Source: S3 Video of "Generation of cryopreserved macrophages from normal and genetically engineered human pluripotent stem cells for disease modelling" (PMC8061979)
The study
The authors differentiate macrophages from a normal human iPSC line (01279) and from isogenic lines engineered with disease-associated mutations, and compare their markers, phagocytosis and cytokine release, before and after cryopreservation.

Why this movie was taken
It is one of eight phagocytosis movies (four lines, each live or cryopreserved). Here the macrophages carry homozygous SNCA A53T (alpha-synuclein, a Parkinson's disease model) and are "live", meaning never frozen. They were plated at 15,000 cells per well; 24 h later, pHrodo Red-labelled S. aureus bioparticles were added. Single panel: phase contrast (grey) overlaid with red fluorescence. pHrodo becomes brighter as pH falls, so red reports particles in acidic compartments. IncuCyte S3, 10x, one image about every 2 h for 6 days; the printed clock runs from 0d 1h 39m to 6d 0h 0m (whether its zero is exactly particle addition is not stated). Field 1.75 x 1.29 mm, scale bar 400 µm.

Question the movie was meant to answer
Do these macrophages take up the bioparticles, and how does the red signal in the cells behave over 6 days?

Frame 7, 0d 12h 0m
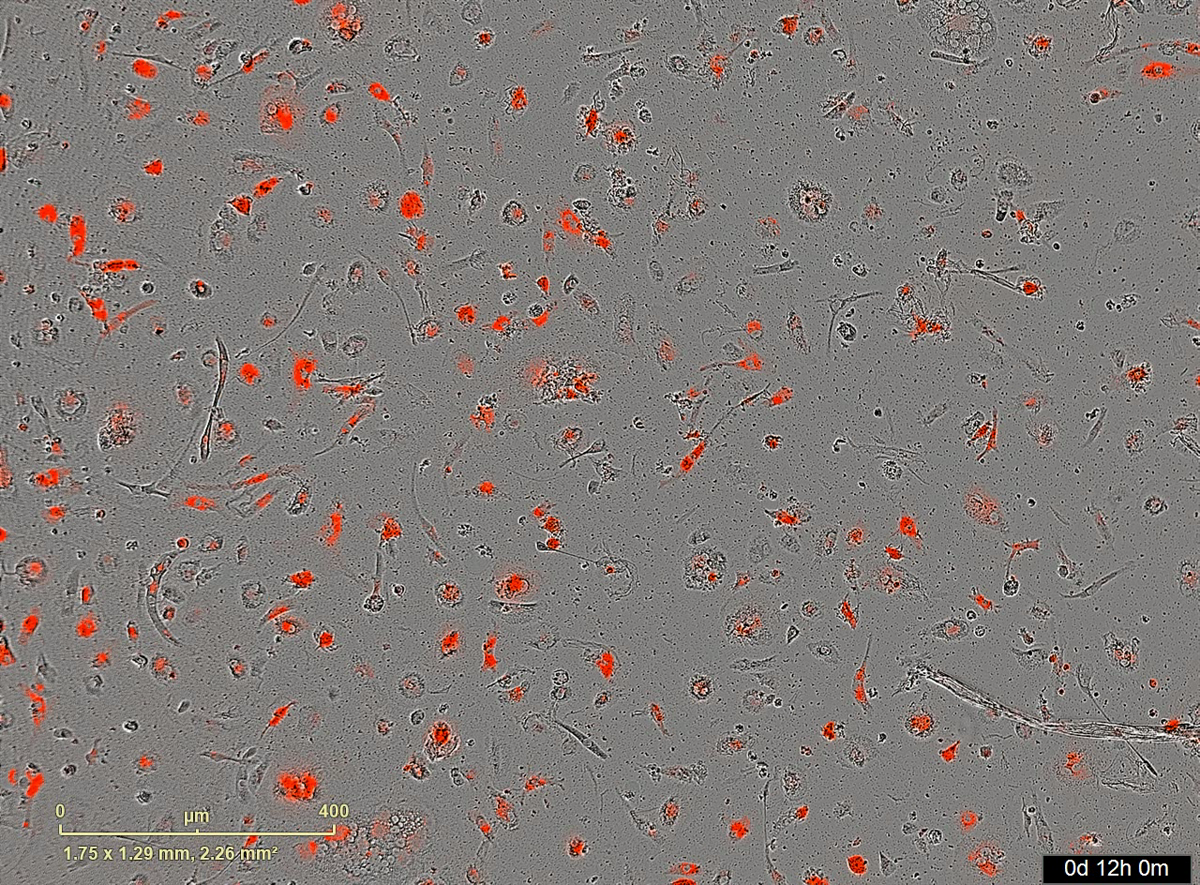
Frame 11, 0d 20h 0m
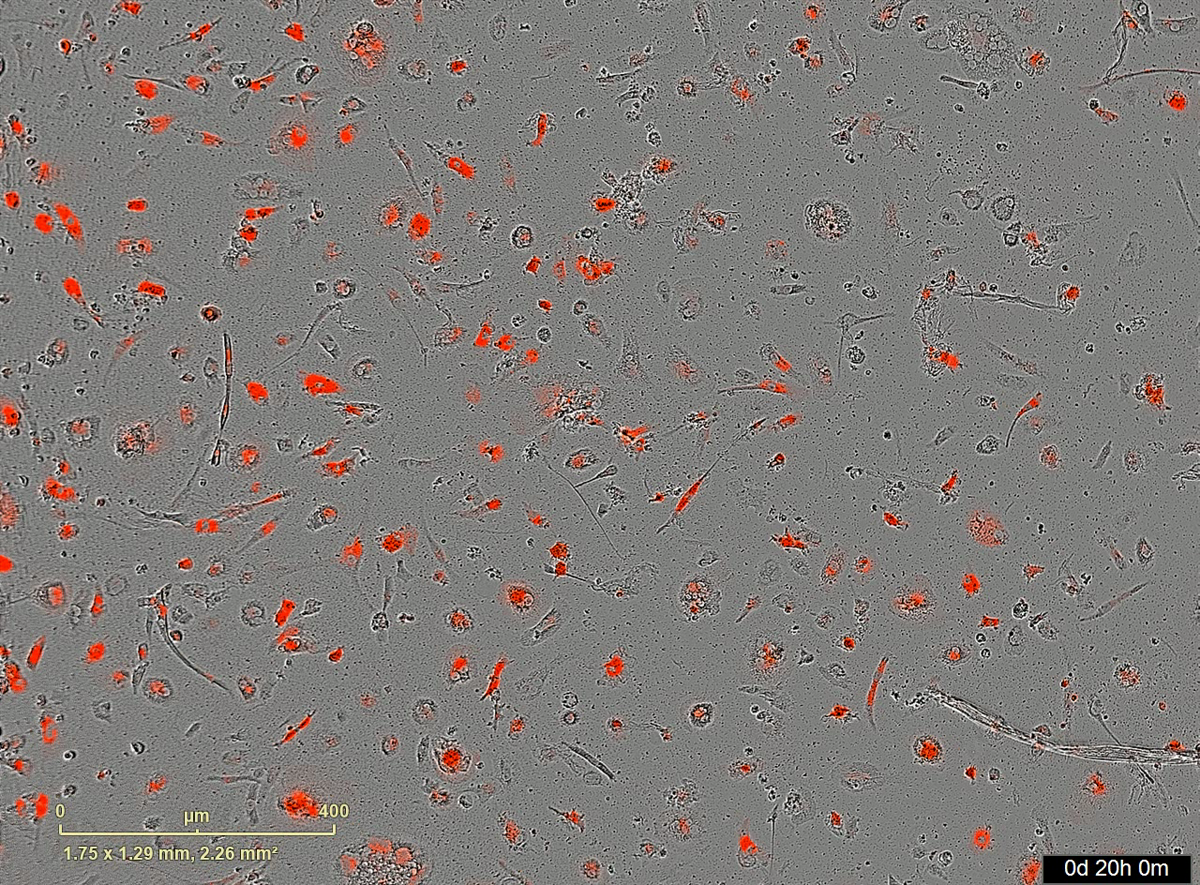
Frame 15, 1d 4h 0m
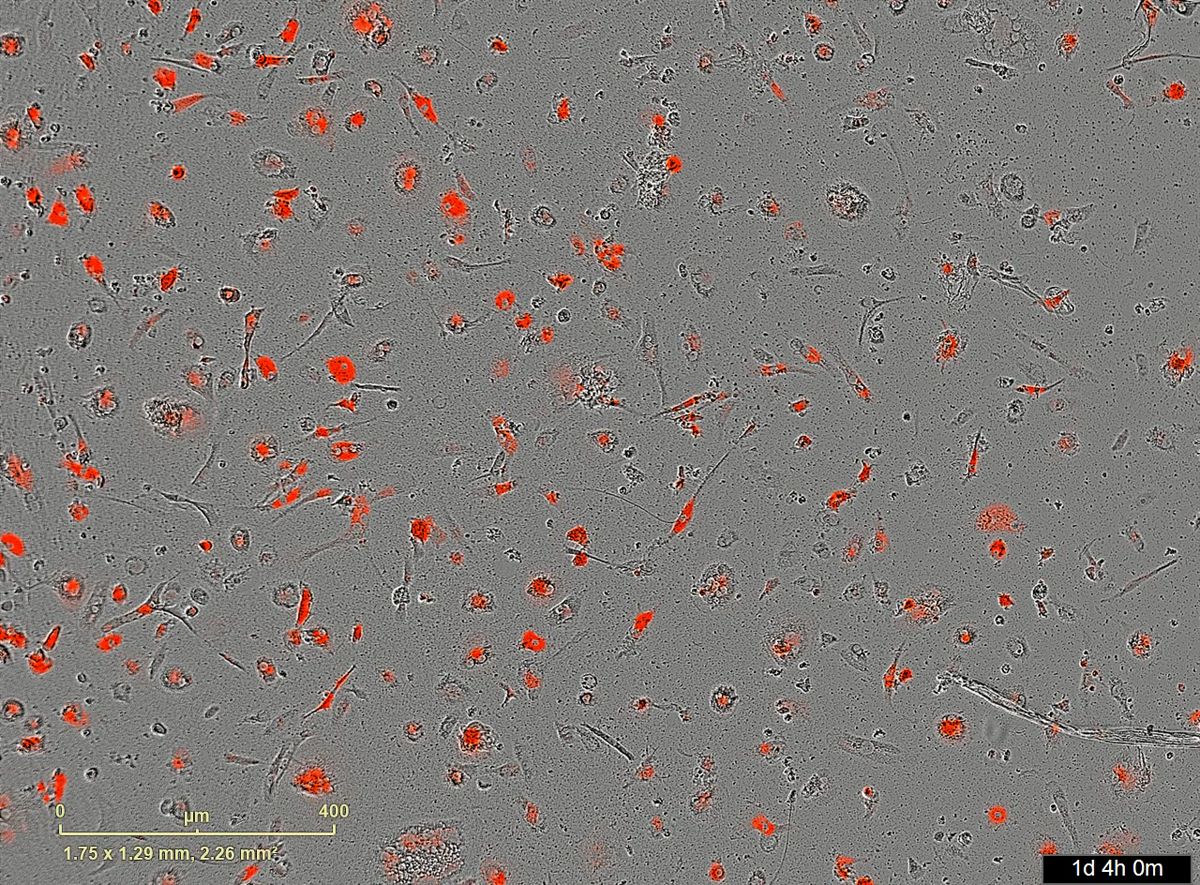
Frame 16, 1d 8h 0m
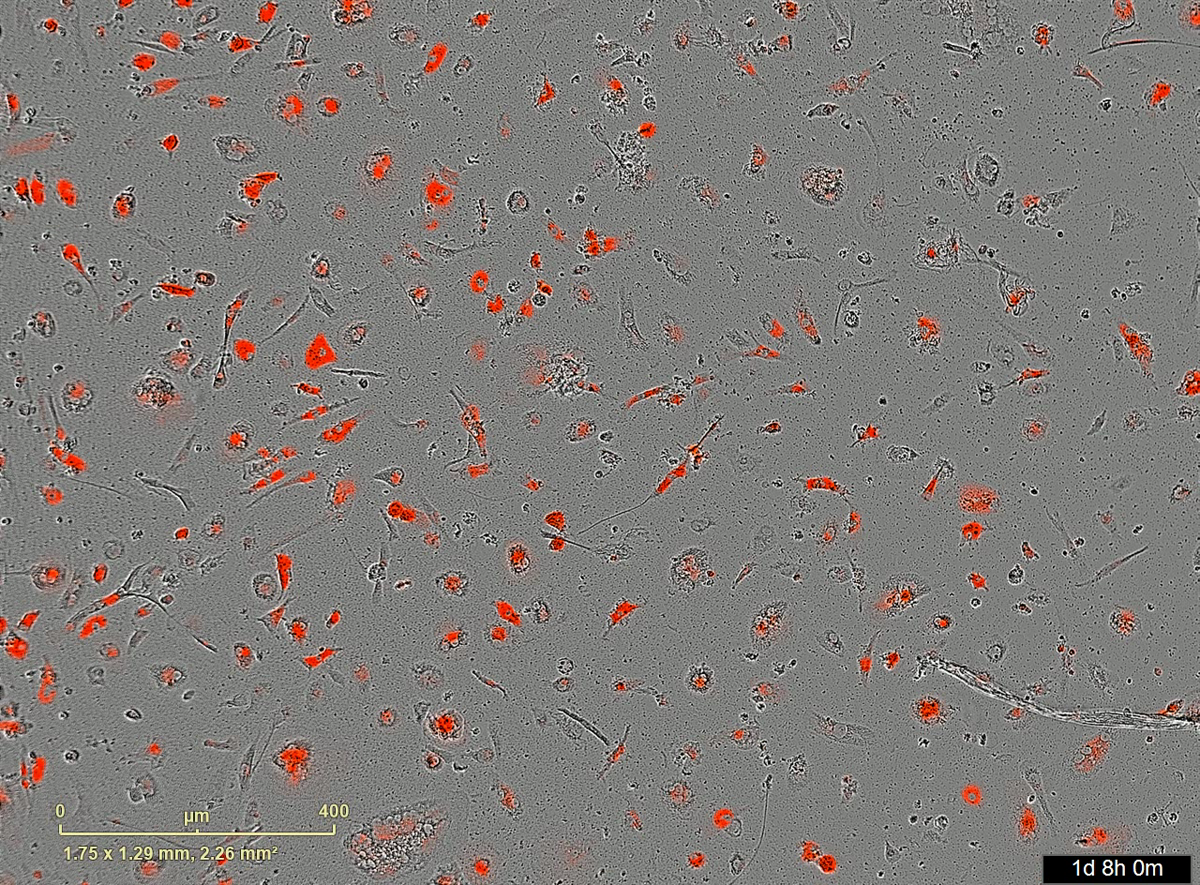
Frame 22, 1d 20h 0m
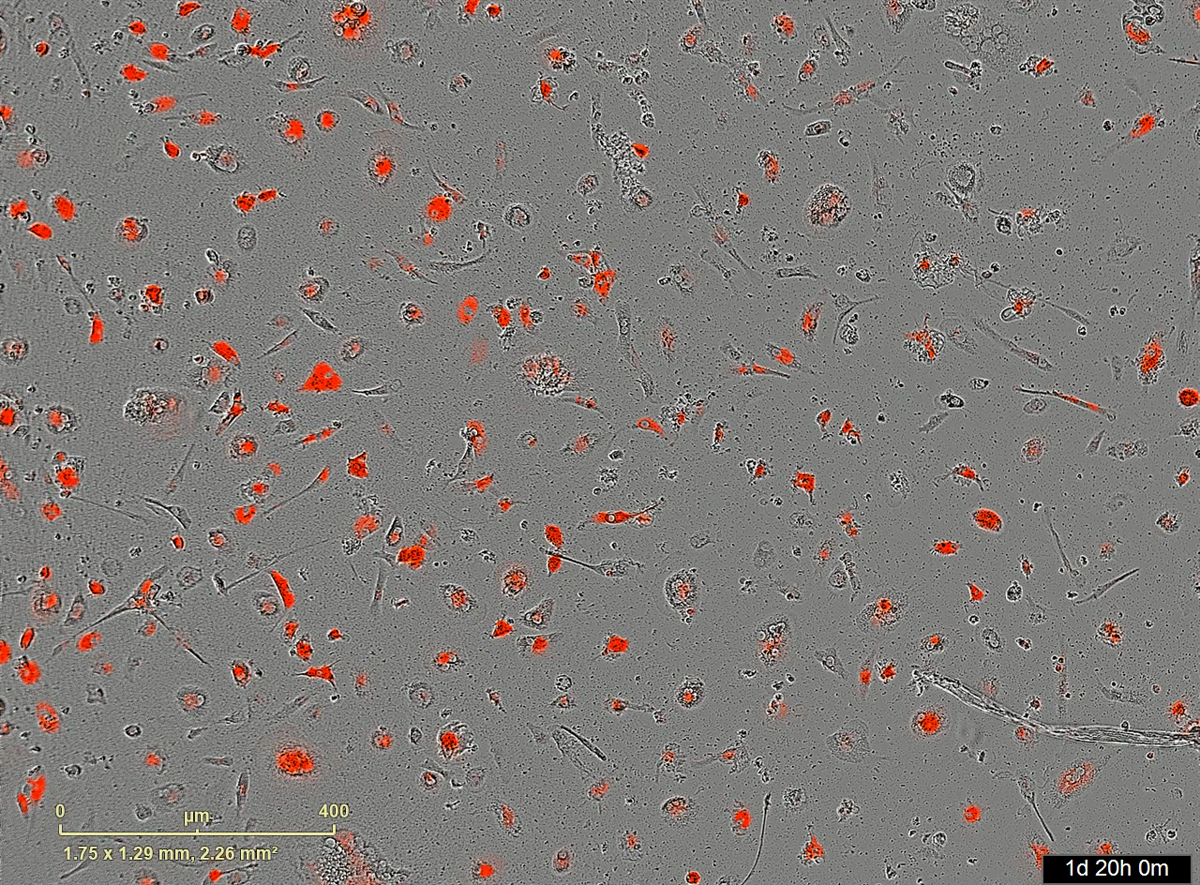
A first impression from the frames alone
Possible division of a heavily loaded macrophage with near-equal sharing of acidic cargo. The frames show one loaded body at 1d 4h and two similar, touching bodies at 1d 8h, with combined labelled area about 720 µm² against 690 µm² and similar total signal; they stand clearly apart by 1d 10h. Known: macrophages can divide and split ingested particles. Inference: a human iPSC-derived macrophage, usually thought to be largely non-dividing once mature, may have divided while full of phagosomes. The 4 h gap hides mitosis, so two overlapping cells parting is a real alternative.

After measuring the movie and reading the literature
One particle-filled macrophage may have divided
In one case only, a human stem-cell-derived macrophage packed with swallowed bacterial particles became two loaded bodies across a 4-hour gap in filming; division is the likeliest reading, but no nucleus or dividing stage was seen and the sharing of cargo cannot be measured.

The decisive tests, a nuclear marker, EdU or frames every few minutes, do not exist for this movie, so division is inferred from one event.

Macrophages made from human stem cells are described in a review as lacking proliferative capacity. The first reader suggested that one, filled with acidified bacterial particles, divided. The one-to-two change is real; division is its likeliest cause, at about 60%.

From frame 3 to 15 one compact loaded body can be followed. Its labelled area is 540-598 µm² in frames 10-14 and 710 µm² at 1d 4h. At 1d 8h there are two touching bodies (746 µm² together), and at 1d 10h two separate ones, 470 and 321 µm². They touch and part repeatedly afterwards, and compact loaded bodies remain there in the later frames viewed.

The main rival is the arrival of another loaded cell. Several measurements favour it. The body had already enlarged at frame 15; the pair is about 40% larger than the body of frames 10-14; a touching pair at frame 20 has the same solidity as frame 15; and a neighbour elsewhere in the field did walk up and imitate a division in the same interval. Against it, matching every loaded body within 277 µm left no suitable donor in either step, although a cell settling from the medium would escape that test. Long-standing overlap of two cells is unlikely, because the earlier body was too small and the same pair shows two lobes when touching.

'Near-equal sharing' is not established. The area split is 59:41 just after separation and about even later. The red overlay is clipped: total red is flat within hours while the published intensity rises for about two days. Both bodies contain acidic cargo; how much each received is unknown.

The event was not repeated: 0 of 5 other movies. An automated one-to-two criterion fired 36 times forward and 46 times in reversed time in five movies, and a stricter one 17 and 26 in six, so the criterion alone is no evidence. Both recovered this event, and it was the only convincing split among those viewed. How many divisions these detectors miss is unknown.

The paper plots only whole-well intensity for this assay and the passages found do not mention dividing macrophages. Its medium contains M-CSF and IL-1beta, so occasional division would not be surprising. Mouse macrophages dividing with ingested particles are already described. What would be new is only the human stem-cell-derived cell type.

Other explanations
1. A second loaded cell arrived and overlapped between f14 and f15, or arrived in the f15-16 gap: about 30%. For: area rise at f15, pair larger than the earlier body, missing scan, crowded field, f20 solidity equal to f15. Against: no missing donor. A cell settling from the medium, or one that became red only then, would escape this test.
2. Two stacked cells throughout f3-f14 that then part: about 4%. Against: the f10-14 body is too small (540-598 v 785-791 µm²) and stays round, while the same two bodies show two lobes when touching in f16, 19-22 and 24.
3. The faint neighbour at the right of the mother becomes the second body: about 4%. Against: a faint companion is still beside the pair in f16-21.
4. Fragmentation of a dying cell: about 2%. Against: both bodies stay intact and motile.
5. Segmentation or registration artefact: excluded by eye for this event, though it explains most other detector hits.

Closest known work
Nearest opened: PMC2535564 (keyword passages). J774.16 mouse macrophage-like cells, and too rarely for statistics primary mouse macrophages, divide with ingested yeast or beads; beads were shared as chance predicts, and equal and unequal sharing both occurred. Same: a phagocyte dividing with cargo reaching both daughters. Differs: mouse, particle counts. What is left as new is only the cell type (human iPSC-derived) and the bacterial-particle cargo, from one unproven event.
PMC11839195 (passages opened): review saying pluripotent-stem-cell-derived macrophages lack proliferative capacity; the passages read do not treat loaded cells dividing.
PMC7221108 (opened): bioparticle phagocytosis in iPSC macrophages; its only 'prolifer' passage concerns tissue macrophages.
PMC3430961 (not opened, abstract): macrophages in mitosis after Candida uptake; hyphae inhibit division.
PMC2688256 (not opened): a proliferative subpopulation of human monocytes.

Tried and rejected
(a) Watershed one-to-two detector, five movies: 36 forward and 46 time-reversed hits, so the criterion has no specificity by itself; it did recover the target. All 36 forward and 29 of 46 reversed were viewed: the target was the only convincing split; most others were one cell segmented in two, or neighbours; no convincing merge among the 29.
(b) Stricter connected-component detector, six movies: 17 forward and 26 reversed; it recovered the target. 16 of 17 forward and 21 of 26 reversed were displayed, many only at small size; six forward others and one reversed were enlarged and none was a division.
(c) A second candidate near (533,640), f15-16, was a neighbour walking up, which shows that arrivals imitate divisions in this same interval.
(d) A spindle cell near (293,699), f5-15, is read as one cell with a dark middle.
(e) Cargo partition by intensity abandoned: clipped display.

